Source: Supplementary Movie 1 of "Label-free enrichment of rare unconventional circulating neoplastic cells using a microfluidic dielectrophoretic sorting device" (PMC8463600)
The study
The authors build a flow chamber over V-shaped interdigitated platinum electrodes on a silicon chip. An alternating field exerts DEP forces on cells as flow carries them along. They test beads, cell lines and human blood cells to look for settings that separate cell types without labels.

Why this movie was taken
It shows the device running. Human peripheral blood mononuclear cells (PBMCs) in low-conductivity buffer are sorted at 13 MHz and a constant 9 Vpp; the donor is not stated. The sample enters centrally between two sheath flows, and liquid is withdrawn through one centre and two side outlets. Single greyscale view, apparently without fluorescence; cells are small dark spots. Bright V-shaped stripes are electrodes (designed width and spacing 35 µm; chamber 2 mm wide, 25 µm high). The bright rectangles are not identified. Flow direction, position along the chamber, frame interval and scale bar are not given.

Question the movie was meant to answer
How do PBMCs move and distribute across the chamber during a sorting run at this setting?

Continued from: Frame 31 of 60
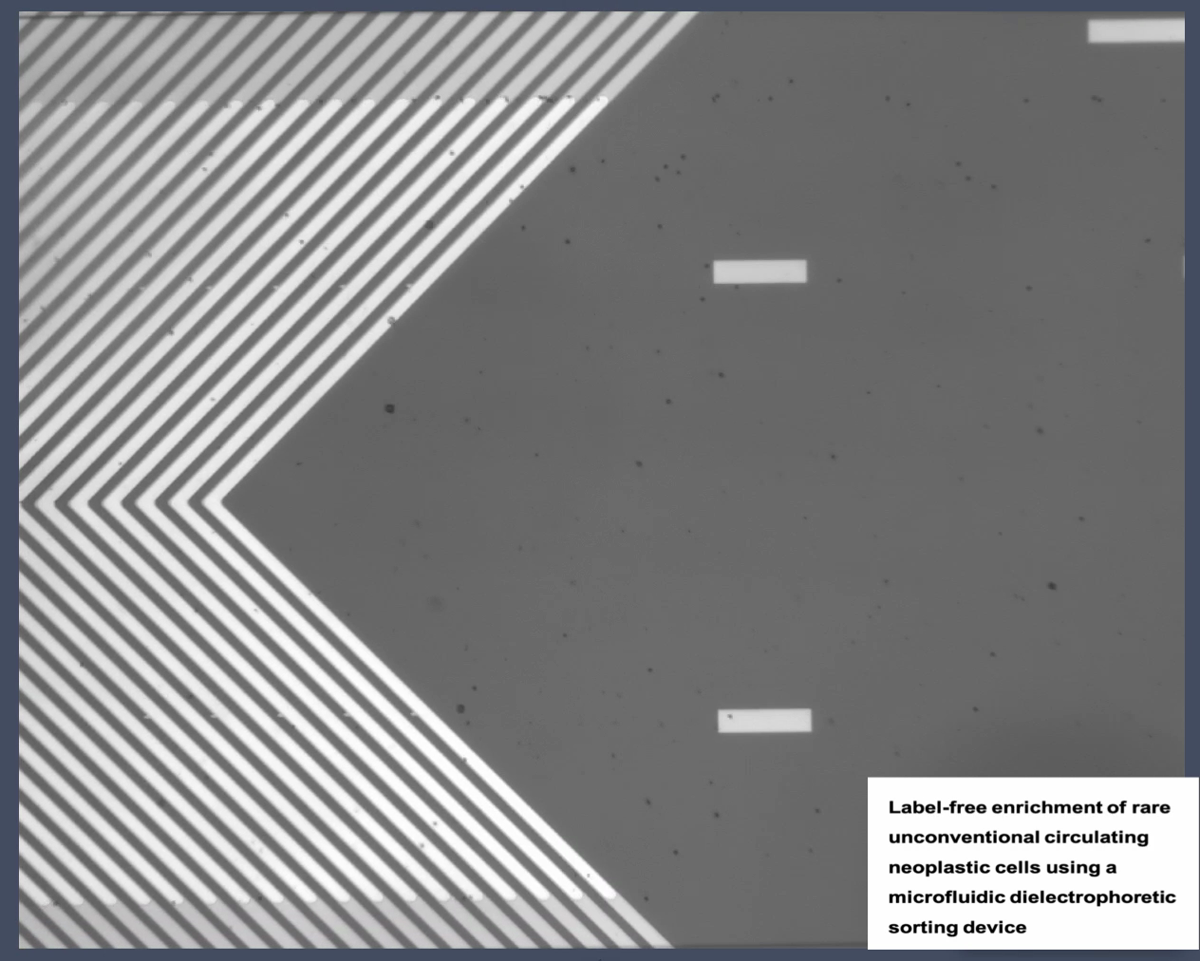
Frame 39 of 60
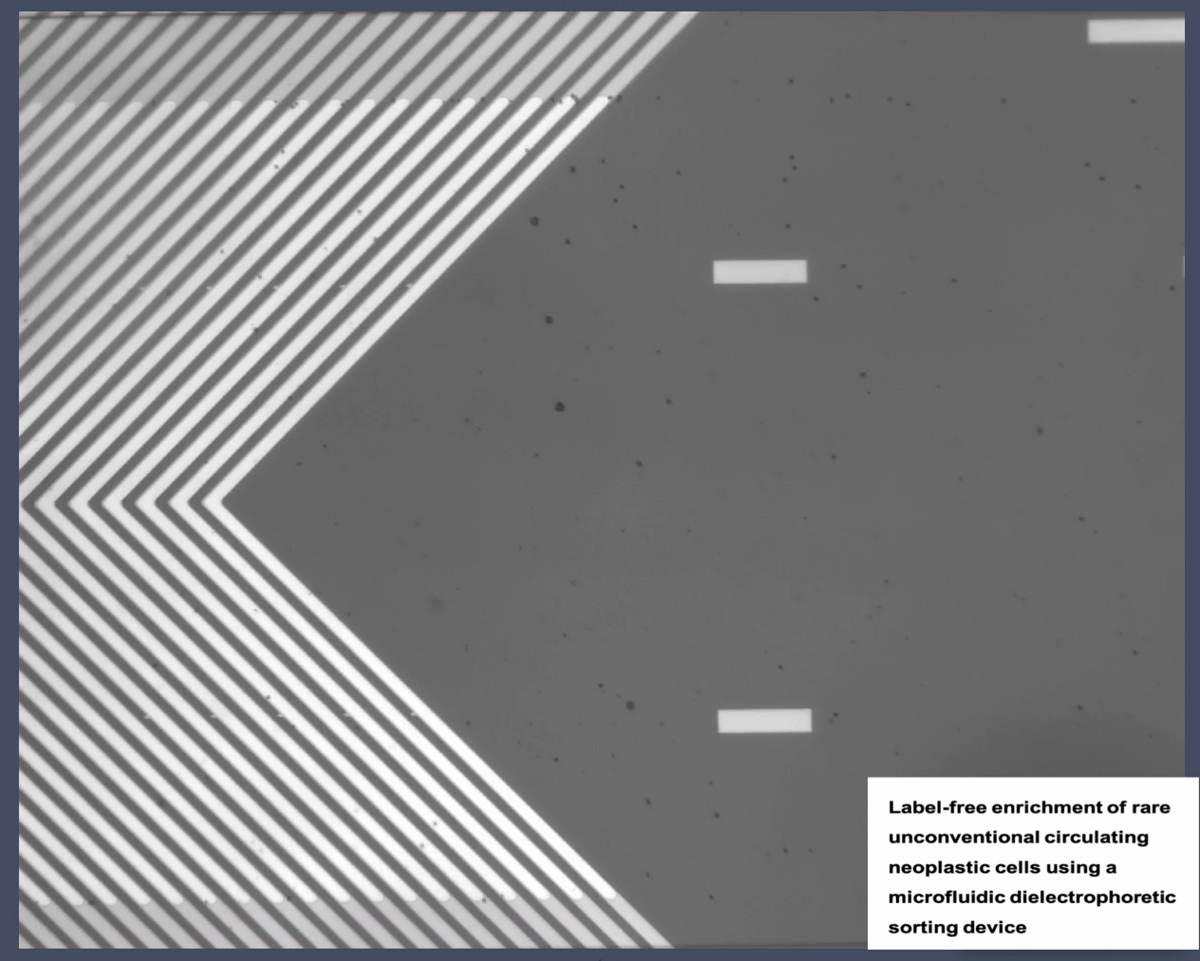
The large bodies each speed up as they clear the last electrode, strengthening the case that positive DEP retards particles over the array. The neighbour that had kept a steady pace lengthens its step by over a third and now matches the midline body. The one nearer the side lengthens its step by about a third only when it clears the edge, later and farther along the chamber. This tracks the slanted electrode edge better than any fixed change in chamber cross-section. The lateral body stays slower, however, so its position across the flow or its height probably also matters.

Small cells over the array cover roughly two-thirds as much ground as the followers that have just cleared it. Two of the trio nearly match the downstream row's pace, while the third, nearest the side, lags and deforms their formation. This suggests gradual recovery rather than capture. Small cells over the electrodes keep drifting outward, by about 3% of their path in the busier half and about 1% for the two traced in the other. Beyond the array the outward drift stops. This mirrored pattern fits weak V-shaped steering, although field-driven fluid motion could contribute.

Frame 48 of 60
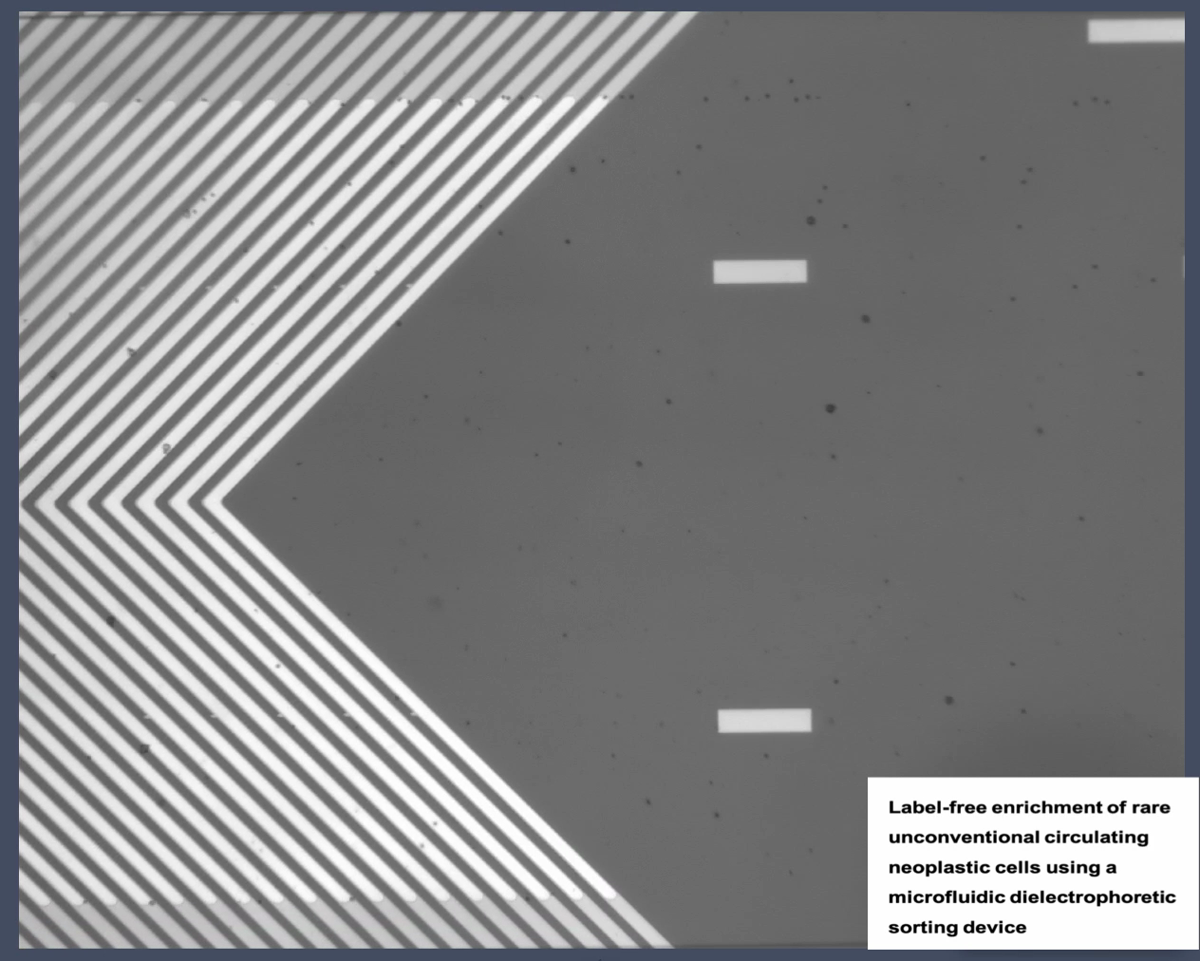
The flow carries the earlier large bodies through the electrode-free region as another group of large bodies enters the view over the array. Two newcomers near the midline advance at a nearly steady pace, only about half that of the bodies already clear. This repeats the slow-then-fast transition and fits retardation by positive DEP, although the groups may also ride at different heights.

Off the array, the lateral body lengthens its step and now matches the midline body, while the neighbour outruns both by about one-sixth. Part of that gap arises because the midline body loses about a tenth of its pace as it overlaps a fixed spot, then recovers. It may have brushed an adhered cell, though contact is not shown. Closeness to the midline does not alone set speed.

Over the array, a grainy large body gains on small cells lined up along an electrode. Their alignment fits attraction to a shared edge, but their approach does not show adhesion. Small cells over the electrodes again edge outward, by about 3% of their path in one half and 1% in the other, and rows still follow both lateral boundaries.

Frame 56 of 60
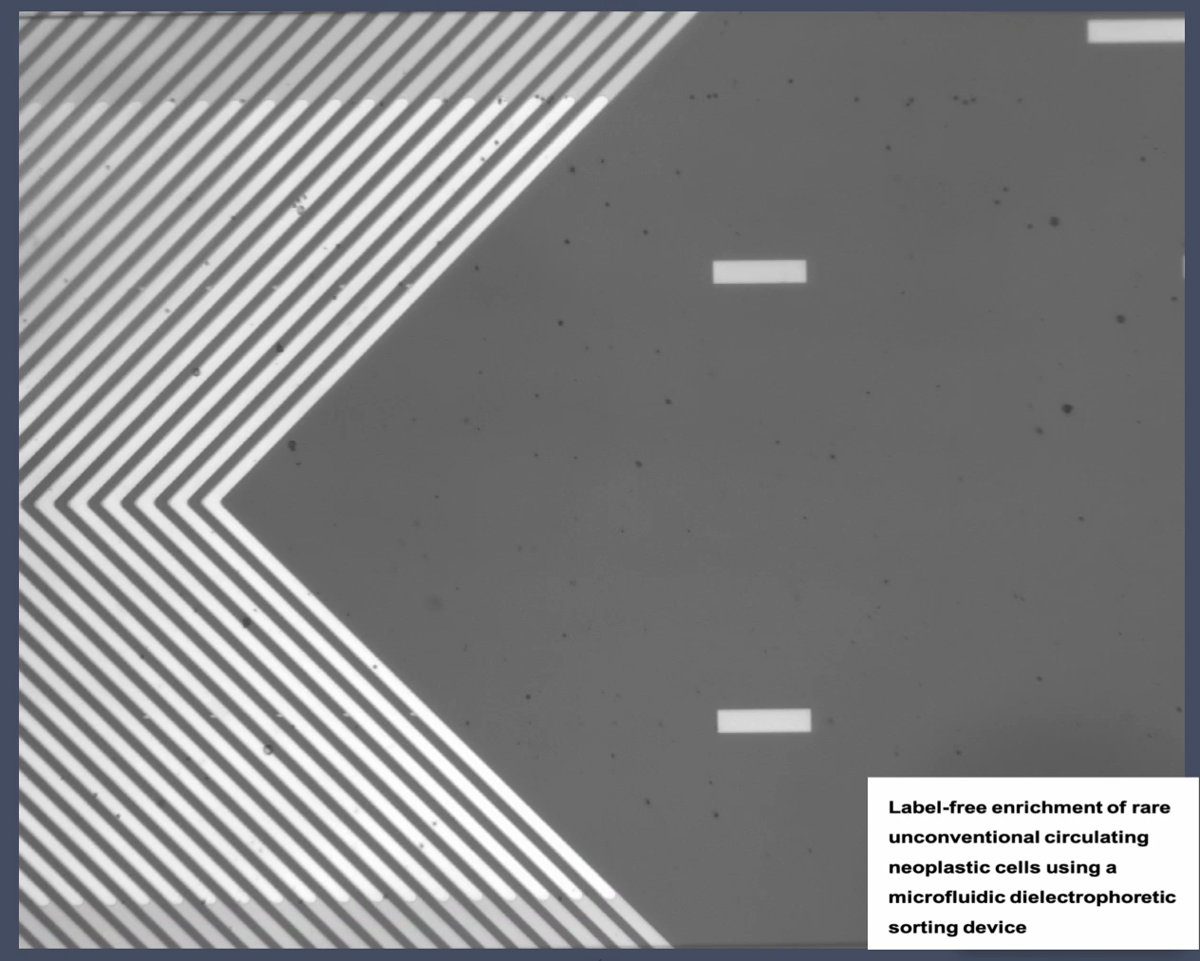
The flow brings another large body off the electrodes while a grainy one closes on the small cells ahead of it. The midline newcomer holds a steady pace over the electrodes, then lengthens its step by nearly a fifth as it clears the last edge. That repeats the earlier slow-then-fast transition and fits release from positive DEP. Large bodies still over the array cover only about half to three-fifths of the ground covered by those already clear.

The grainy body keeps its pace and overtakes the slower small cells, which end up bunched against it. Induced dipoles or a shared field maximum could hold them together, but passing at different heights would look the same; adhesion is not shown.

Off the array, the neighbour's lead over the other two large bodies shrinks to about 4–8%, suggesting gradual convergence. Along the lateral boundary, cells just leaving the electrodes travel only a little over half as far as those downstream. Small cells over the array drift outward by about 3% of their path in one half and 1–2% in the other, with no outward drift beyond it, so weak steering continues to the last strips.

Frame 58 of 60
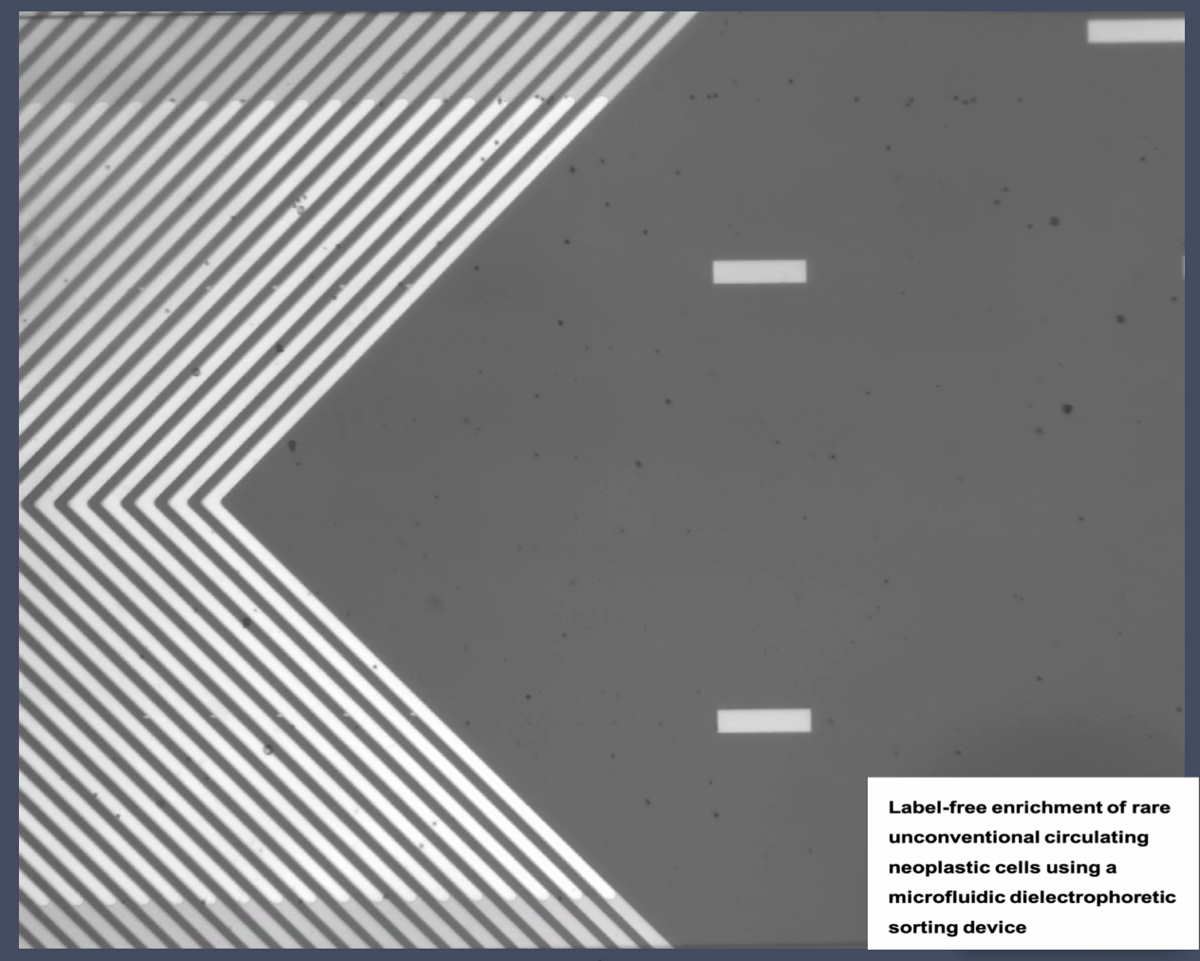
The PBMCs show no measurable movement over this interval. Cells over the electrodes, cells beyond the array and the fastest large bodies all keep the same positions. DEP capture would not explain this, because it acts near the electrodes and would not also hold cells far downstream in the electrode-free region. A sudden flow stop could halt them all, but repeated video frames are more likely, given the earlier stepwise advance.

The pause therefore says nothing new about cell speed or release from the field. Nor does the unchanged contact between the grainy body and the small cells bunched against it show adhesion, since no relative motion was sampled. PBMCs remain spread across the chamber, with no new evidence of lateral sorting.

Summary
Pressure-driven flow carries PBMCs over slanted electrodes, whose arms fan outward downstream, while the 13 MHz field polarises them, largely through their cytoplasm. Positive DEP would pull cells toward electrode edges near the slow floor, and drag would carry them on; this mechanism is inferred, since only motion is visible. At frame 1 the cells were already spread across the chamber, with a dense row along one wall and a thin one along the other. Throughout, small cells over the electrodes moved at little more than half the speed of those well downstream and edged outward by 1–4% of their path; both effects faded once they left. From frames 23 to 48, four large bodies crossed the last electrodes and sped up as each cleared the edge (two by frame 31, two more by 39). By frame 48 a second group had arrived at about half the pace of the cleared bodies, and one of these sped up on leaving by frame 56. A grainy body caught up with several small cells. Frames 56–60 showed no movement, because the video repeats images. Real times are unknown.

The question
The movie answers partly. Near the array's end, PBMCs move steadily downstream, slower over the electrodes and faster beyond them. At the same distance along the chamber, cells still over the electrodes are slower than those already clear, so chamber geometry alone does not explain it. They do not leave as one central stream: over the array the central fifth of the width holds about one moving cell at a time, against about 33 in one half, including its wall row, and 10 in the other. Cells over the electrodes drift toward the nearer wall, median 3% of their path in one half and 2% in the other, and this stops at the array edge. That fits weak V-shaped steering, which a long array would accumulate into outward sorting of cells loaded centrally. Without the inlet, the outlets, cell identities or a field-off run, the movie cannot show which PBMC types separate, whether DEP is positive, or prove that DEP set the distribution.

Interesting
1. Cells favour one half and its wall about three to one, although the electrodes and the outward drift are roughly symmetrical. Steering can explain the sparse midline and the two wall rows; unequal sheath or outlet flow, or loading, probably explains the imbalance. The asymmetry is clear; its cause is uncertain. Swap the side pumps and compare field on and off.

2. The large bodies look about 20–25 µm wide, scaled roughly from the chamber width, near its 25 µm height. They could be PBMC clumps, unusually large cells or debris. Filling the depth would keep their centres in fast flow and explain why they outrun small cells. Confidence is moderate for size, allowing for blur, and low for identity. Stain nuclei, CD45, CD14 and viability, and image their height.

3. Small cells bunch against the grainy body (by frame 56). Dipole attraction, a shared field maximum, adhesion or overlap at different heights could produce this. Confidence in true contact is low. Follow the group beyond the electrodes, switch the field off, and repeat with calcium chelation to test divalent-dependent adhesion.

